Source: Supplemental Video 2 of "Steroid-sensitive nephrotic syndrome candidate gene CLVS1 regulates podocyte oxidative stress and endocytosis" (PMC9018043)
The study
The authors found a homozygous CLVS1 variant in a family with steroid-sensitive nephrotic syndrome. They test what the gene does in zebrafish and in cultured conditionally immortalized human podocytes, kidney filtration-barrier cells, using edited lines and the corticosteroid dexamethasone.

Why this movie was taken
It is one of three live-imaging movies in a cell death assay: control podocytes (Video 1), CLVS1-knockout podocytes (this one, made with CRISPR/Cas9) and steroid-treated knockout podocytes (Video 3). Cells in a 96-well plate are kept in serum-free medium. Single panel: bright field in grey with two fluorescent overlays. Green is a caspase-3 substrate (NucView) that fluoresces when cleaved, a reporter of early apoptosis; red is propidium iodide, which marks late apoptotic and necrotic cells. Overlap of the two appears yellow. The methods give one image every 2 h for 48 h, while the results and figure legend speak of 72 h; no clock is printed, so the exact span of this movie is unsure. Scale bar 1000 µm.

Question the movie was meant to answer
Do podocytes lacking CLVS1 show apoptosis or death during serum starvation, and if so when and how much?

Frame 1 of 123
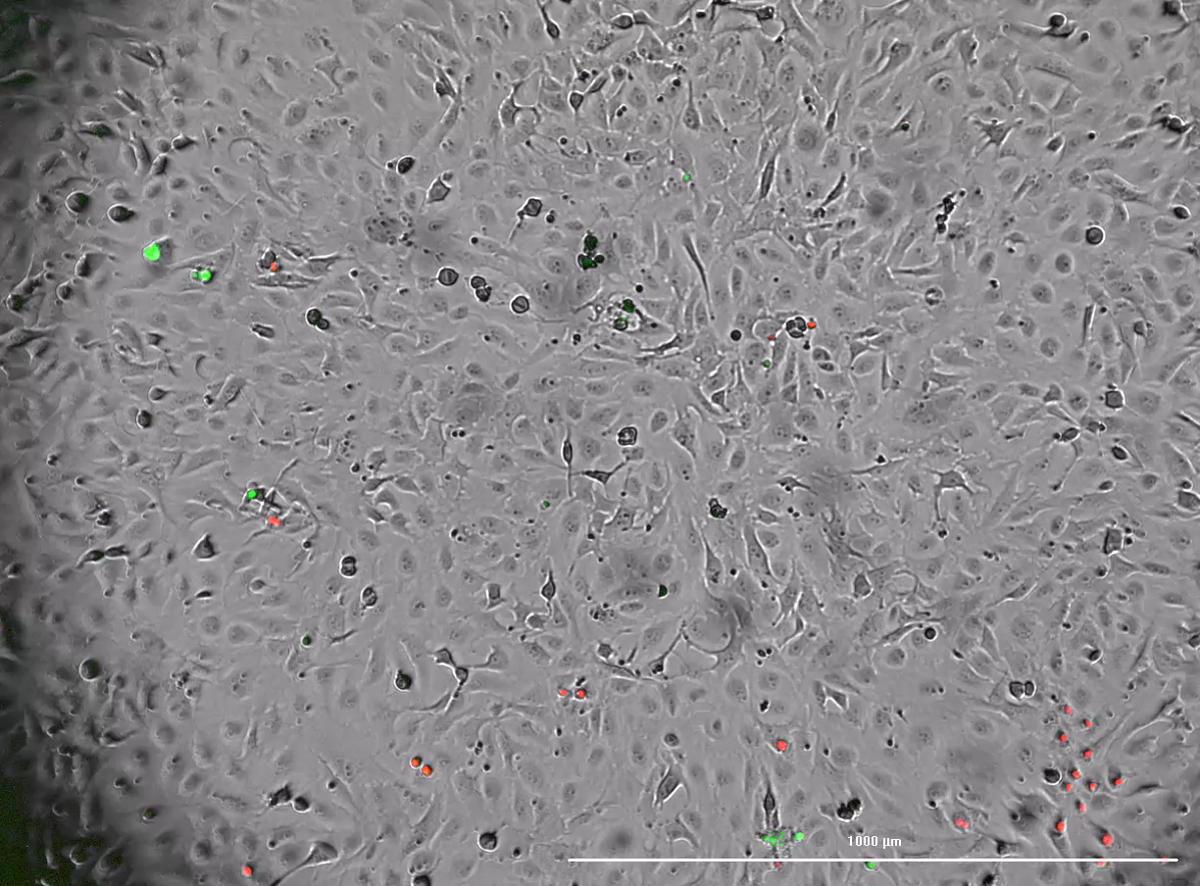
Most of these CLVS1-knockout podocytes are alive at the start, forming a nearly confluent sheet of flat cells with intact nuclei and visible nucleoli, mixed with spindle-shaped and branched cells. In the kidney, podocytes wrap the glomerular capillaries with actin-supported foot processes joined by slit diaphragms, and because mature podocytes scarcely divide, losing them makes the filter leak. Clavesin-1 is known from other work as a lipid-binding protein of clathrin-coated vesicles that supports endosome and lysosome organization, so its loss could plausibly impair membrane recycling and stress handling.

Serum-free medium withdraws growth-factor survival signals, testing whether the knockout cells can hold off caspase activation. NucView reports caspase-3 cleaving its substrate, and propidium iodide reports membranes that no longer exclude dye.

Only a few dozen cells or fragments among many hundreds carry either label. NucView marks scattered, mostly rounded or clumped cells; propidium iodide marks small, compact bodies, with about a dozen grouped in one patch, probably cells already dead or debris from handling. Many rounded cells carry neither label, so they may be dividing, loosely attached or stressed but not yet committed to death. This is a low baseline, and one frame cannot attribute it to CLVS1 loss.

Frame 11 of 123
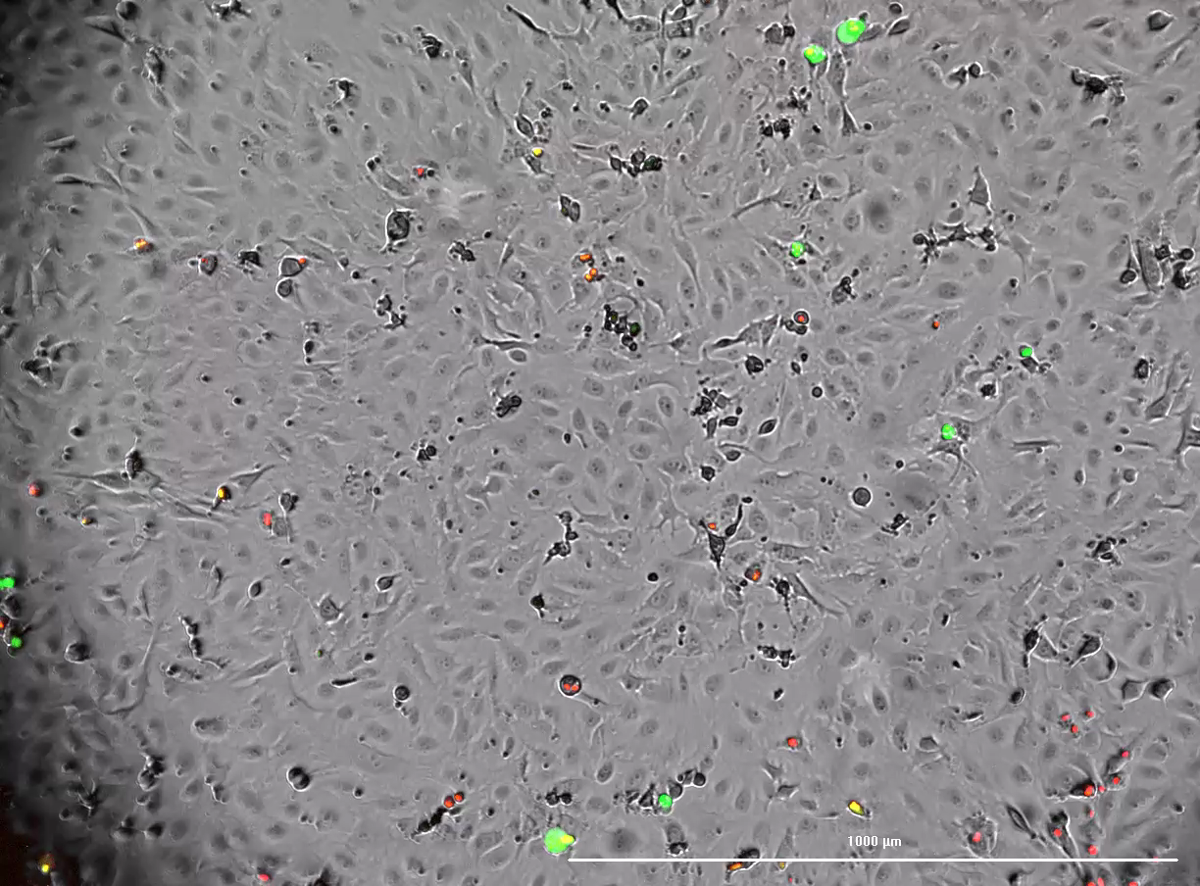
A small fraction of the knockout podocytes is now moving through apoptosis into membrane failure, while the sheet as a whole survives. Several cells that carried NucView alone at the start gained propidium iodide within the next few images, including the bright cell toward the shadowed well edge and a clump near the centre. Executioner caspase activity therefore came before loss of membrane integrity, the order expected of apoptosis ending in secondary necrosis, since culture has few phagocytes to clear dying cells. Their NucView share then weakened, perhaps because propidium iodide competes for DNA or quenches the dye.

New NucView-bright cells have appeared at scattered sites, so caspase-3 activation is continuing, though still in few cells. The propidium iodide patch largely persists, supporting cells already dead at the start. Many unlabelled cells now form dark, knobbly clusters, probably contracting, blebbing or detaching before either reporter registers. Around them, flat cells keep intact nuclei. Starvation or CLVS1 loss could each contribute.

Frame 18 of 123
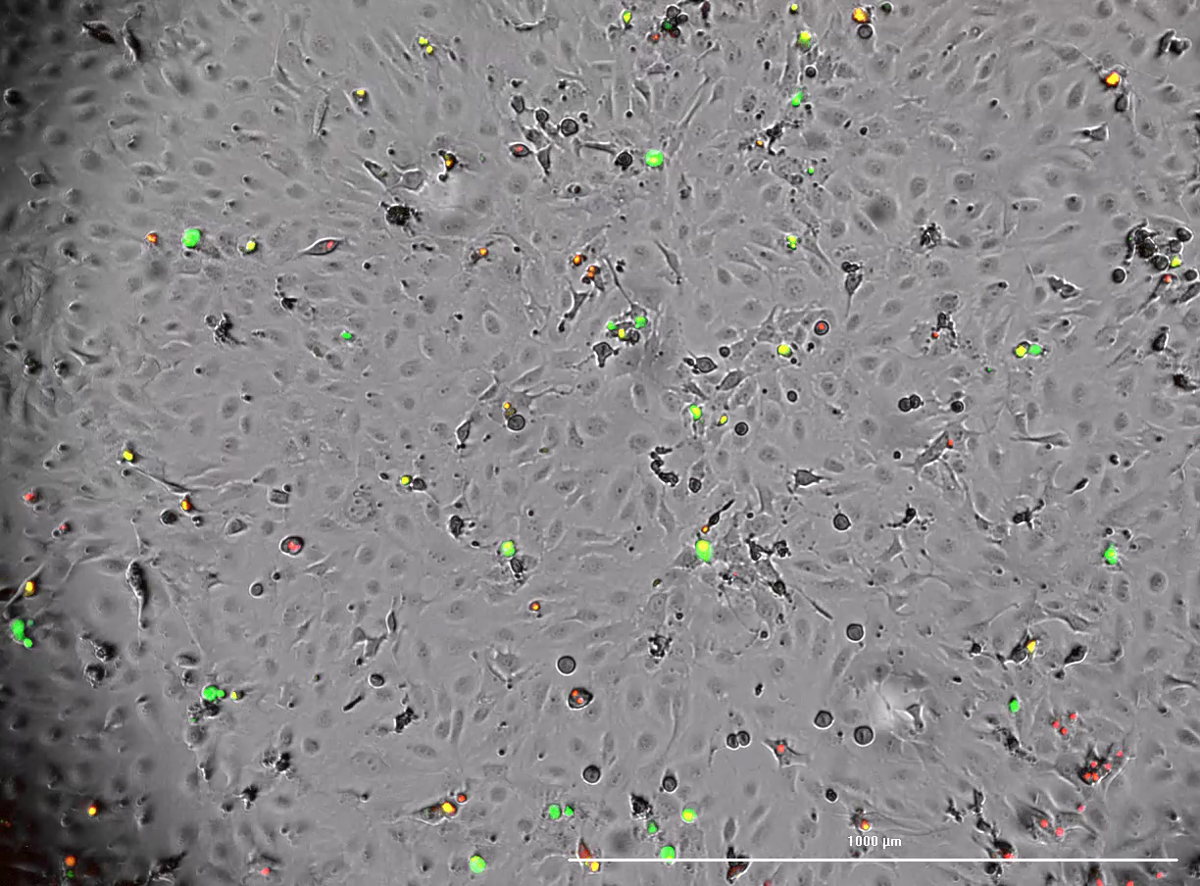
Caspase-3 activation is picking up among the knockout podocytes. NucView-bearing cells, alone or with propidium iodide, have roughly doubled and are scattered across the sheet rather than spreading from one focus. Each cell therefore probably crosses its own death threshold as survival signalling wanes. The movie repeats each image for several frames, so this rise spans only two imaging steps, about 4 h.

Individual cells pass through the sequence quickly. The NucView-bright cell on a branched podocyte right of centre is propidium iodide-positive one step later, then only a small remnant. Many new sites already carry both labels, so caspase activation and membrane failure can fall within a step or two of each other.

Smooth, round, unlabelled cells are also more evident, some as touching pairs. Some of these are probably dividing, unlike the knobbly clusters, and would partly offset the losses, though rounding alone could also mean loosened adhesion. Most flat cells still have intact nuclei and remain joined, so death is rising but still involves a minority.

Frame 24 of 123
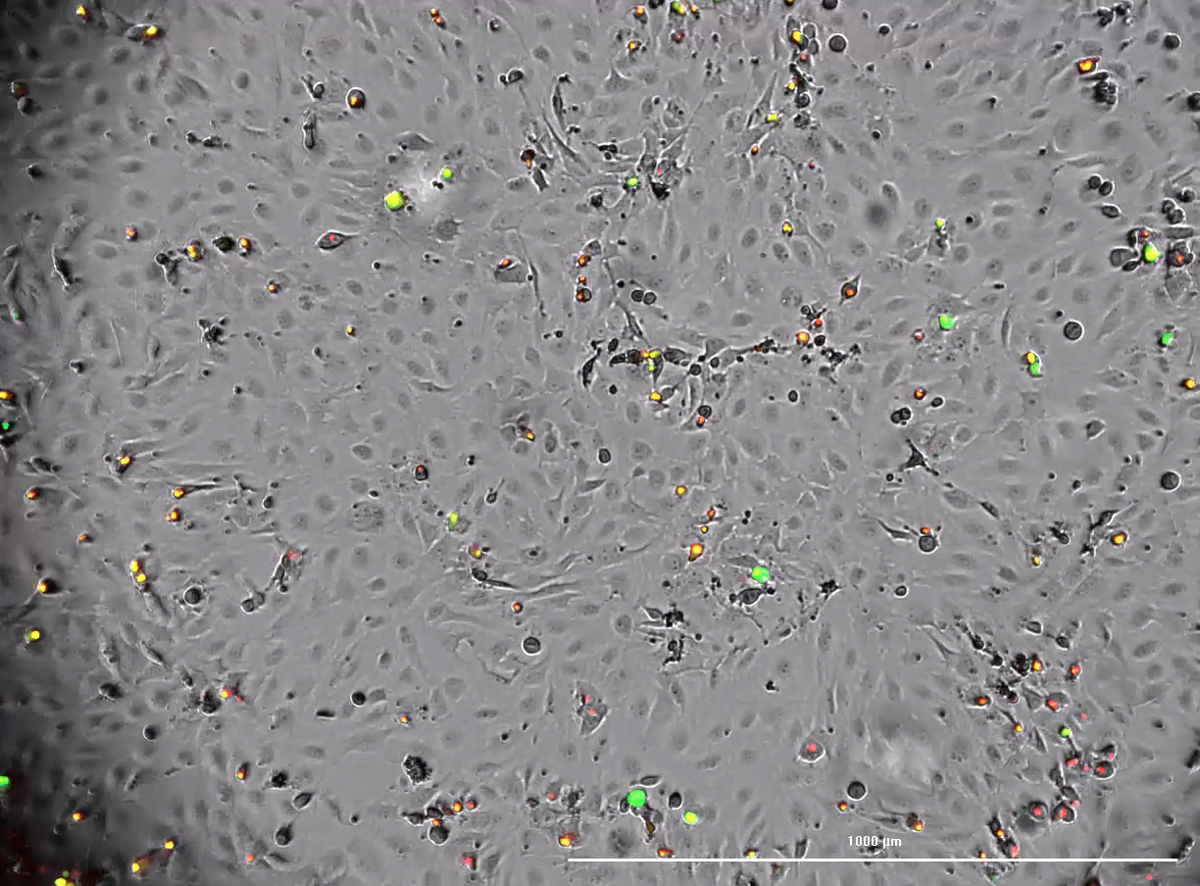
More knockout podocytes are completing apoptosis: cells carrying NucView alone have become fewer, while compact bodies carrying both labels have multiplied across the sheet. Near the shadowed well edge, a large NucView-bright cell shrinks within one step to two small double-labelled bodies, and a neighbouring NucView-positive cell gains propidium iodide as it condenses. Nuclear condensation and fragmentation, followed by loss of membrane integrity, would explain this. Fresh NucView-bright cells still appear, so caspase-3 activation continues.

Death is now denser around the original propidium iodide patch, where many podocytes are dark and contracted. Shared local stress or drifting debris could explain this, so the pattern is no longer purely scattered.

Some cells with small propidium iodide spots appear to change between rounded and spread forms, which dead cells could not do. They may be living podocytes that carry or have engulfed dead fragments, so such spots may overcount deaths. Most of the flat sheet remains intact.

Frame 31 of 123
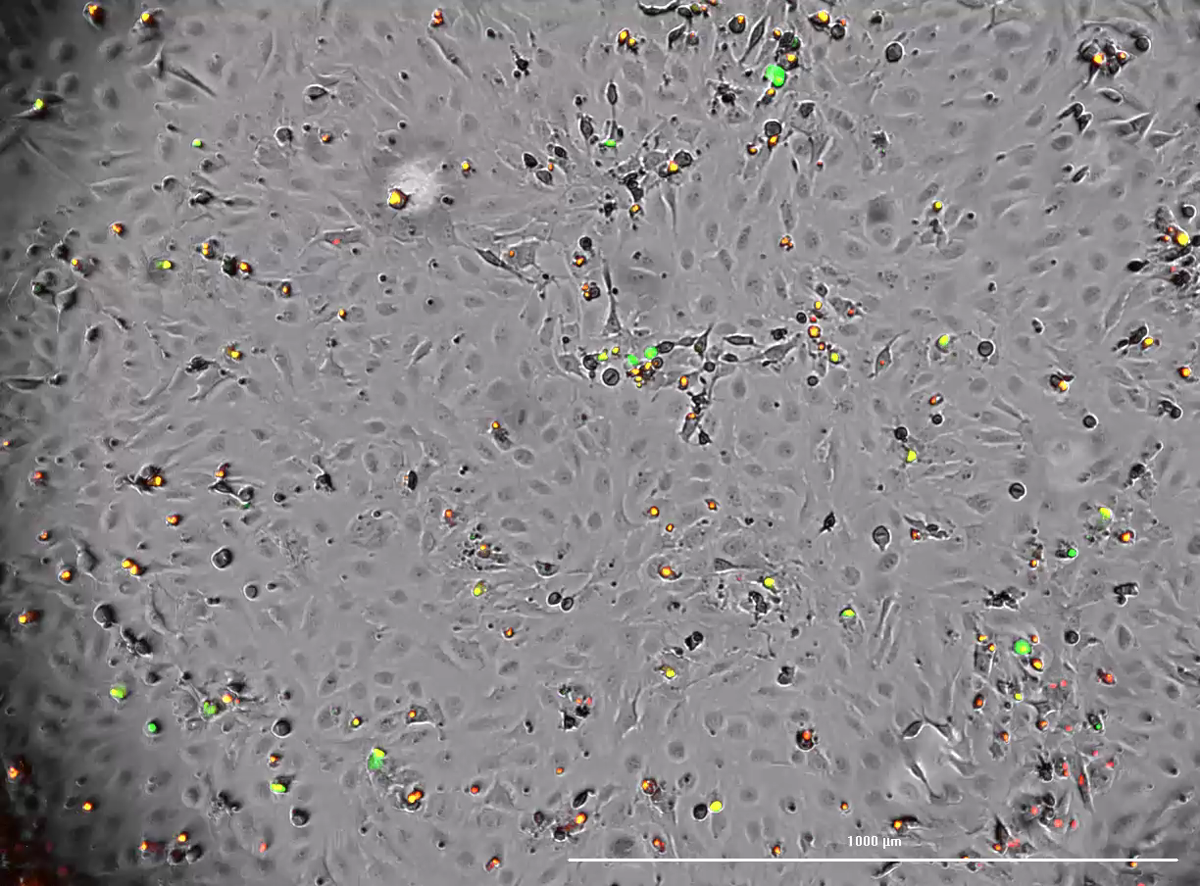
Apoptosis continues at a steady or slightly rising pace, fed by new cells entering as earlier ones finish. The NucView-bright podocyte beside the pale spot in the upper left has gained propidium iodide, while fresh caspase-3-positive cells appear along the lower edge, in the central chain and in the dense patch.

The dark, contracted podocytes now look more clearly like a pre-death stage. One unlabelled, star-shaped cell persists for a step and is then replaced by a compact double-labelled body, and unlabelled clusters in the patch gain NucView. Contraction can therefore precede detectable reporter signal, so labels alone lag behind commitment to death.

A large, rounded cell near the patch carrying a small propidium iodide spot turns knobbly, then condenses with both labels. This fits a living cell that carried a dead fragment and then probably died itself.

Some round, unlabelled cells show a central bar resembling a metaphase plate, supporting division. Most of the sheet still survives.

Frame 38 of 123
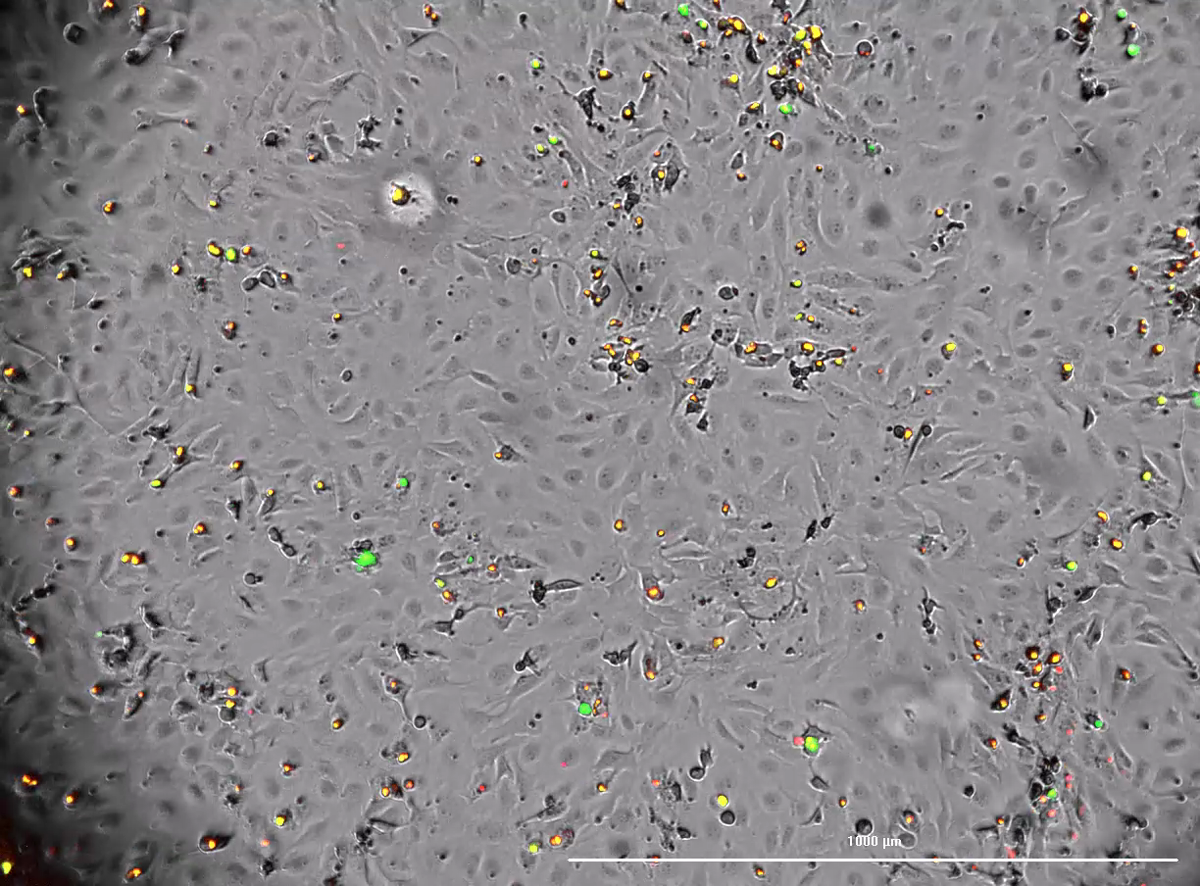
Apoptosis in the knockout podocytes stays concentrated in clusters of contracted cells, while most of the flat sheet still holds intact nuclei. Near the top edge and along the central chain, NucView-bright cells have given way to many compact bodies carrying both labels, as they have in the original patch. Shared local stress, weakened attachment or clumping of dying cells could each explain this. Scattered deaths rise alongside, so the clusters take no larger share than before.

The lag between caspase-3 activation and membrane failure varies. A new NucView-bright cell below centre becomes a small double-labelled body within one step. Of two NucView-positive cells near the right patch, one gains propidium iodide gradually and the other excludes it throughout. New caspase-positive cells still appear, including a large one left of centre and one with a trailing process near the lower edge, so dying cells are still being replenished.

Several smooth, round cells, including those with a central bar, vanish without leaving labelled remains, which fits mitosis and respreading, though detachment is possible. Round cells look fewer here, but two images are too few to say that division is slowing.

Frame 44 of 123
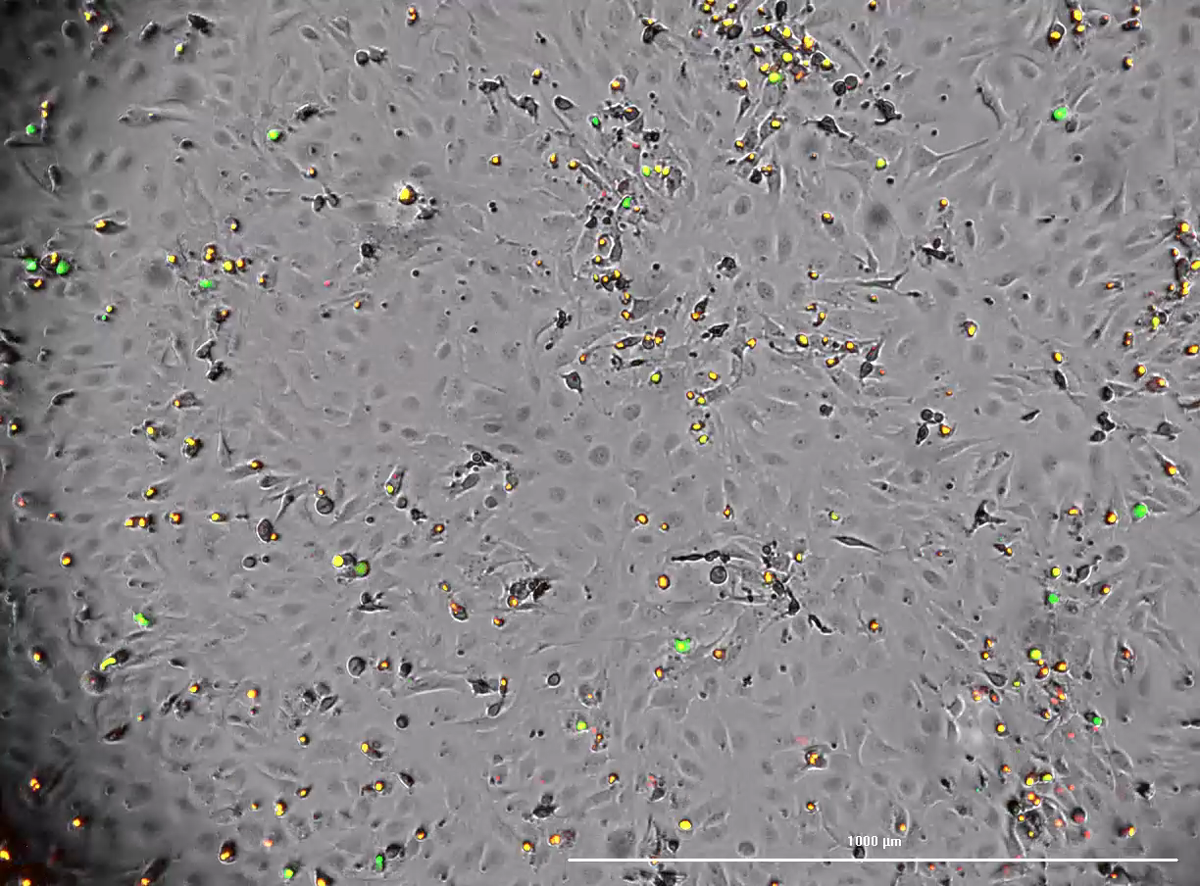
Caspase-3 activation appears in several neighbouring knockout podocytes at once in two places, and most of these cells lose membrane integrity by the next image. In the original dense patch and the top cluster, several large cells gain NucView almost together, then give way to small bodies carrying both labels. Both places were already losing cells, so a higher local death rate, from shared stress or poor attachment, could produce this without neighbours triggering one another, though signals from dying cells remain possible.

The large NucView-bright cell beside a propidium iodide spot, left of the patch, gains propidium iodide in one step and shrinks to a fragmented remnant in the next. A small NucView-positive cell in the patch excludes propidium iodide throughout, so the delay still varies between cells.

New NucView-bright cells appear near the shadowed edge and at scattered sites, so death is not confined to clusters. A contracted, star-shaped cell remains unlabelled, and smooth round cells are common, so some cells probably still divide. Most flat cells keep intact nuclei.

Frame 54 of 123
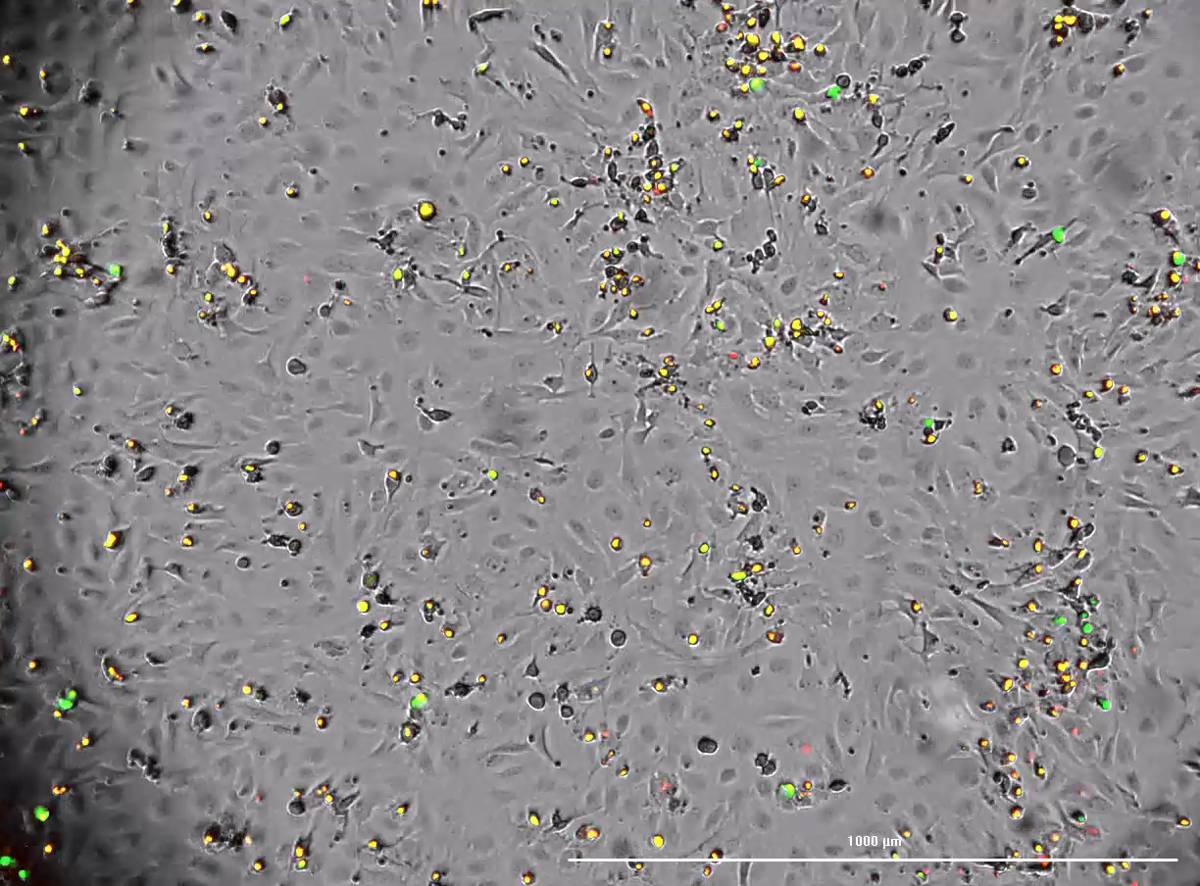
Knockout podocytes are still entering and completing apoptosis, and remains carrying both labels keep building up while NucView-only cells stay a small, quickly replaced group. Below centre, several contracted cells become NucView-positive together, and by the next image most labelled bodies there also carry propidium iodide. The right patch has a similar burst, but several of its cells still exclude propidium iodide.

Near the shadowed edge, an irregular NucView-bright cell condenses to a compact double-labelled body within one step, and that remnant then persists. By contrast, a rounded cell left of centre appears to keep a weakening NucView signal without clear propidium iodide over several images, so membrane failure can be slow after caspase activation.

The left-edge, top and central groups now look like tighter knots of contracted cells and remains, probably as dying cells lose matrix adhesion but cling together. Smooth round unlabelled cells persist, and the surrounding sheet stays mostly continuous with intact nuclei. Starvation and CLVS1 loss cannot be separated here without the control.

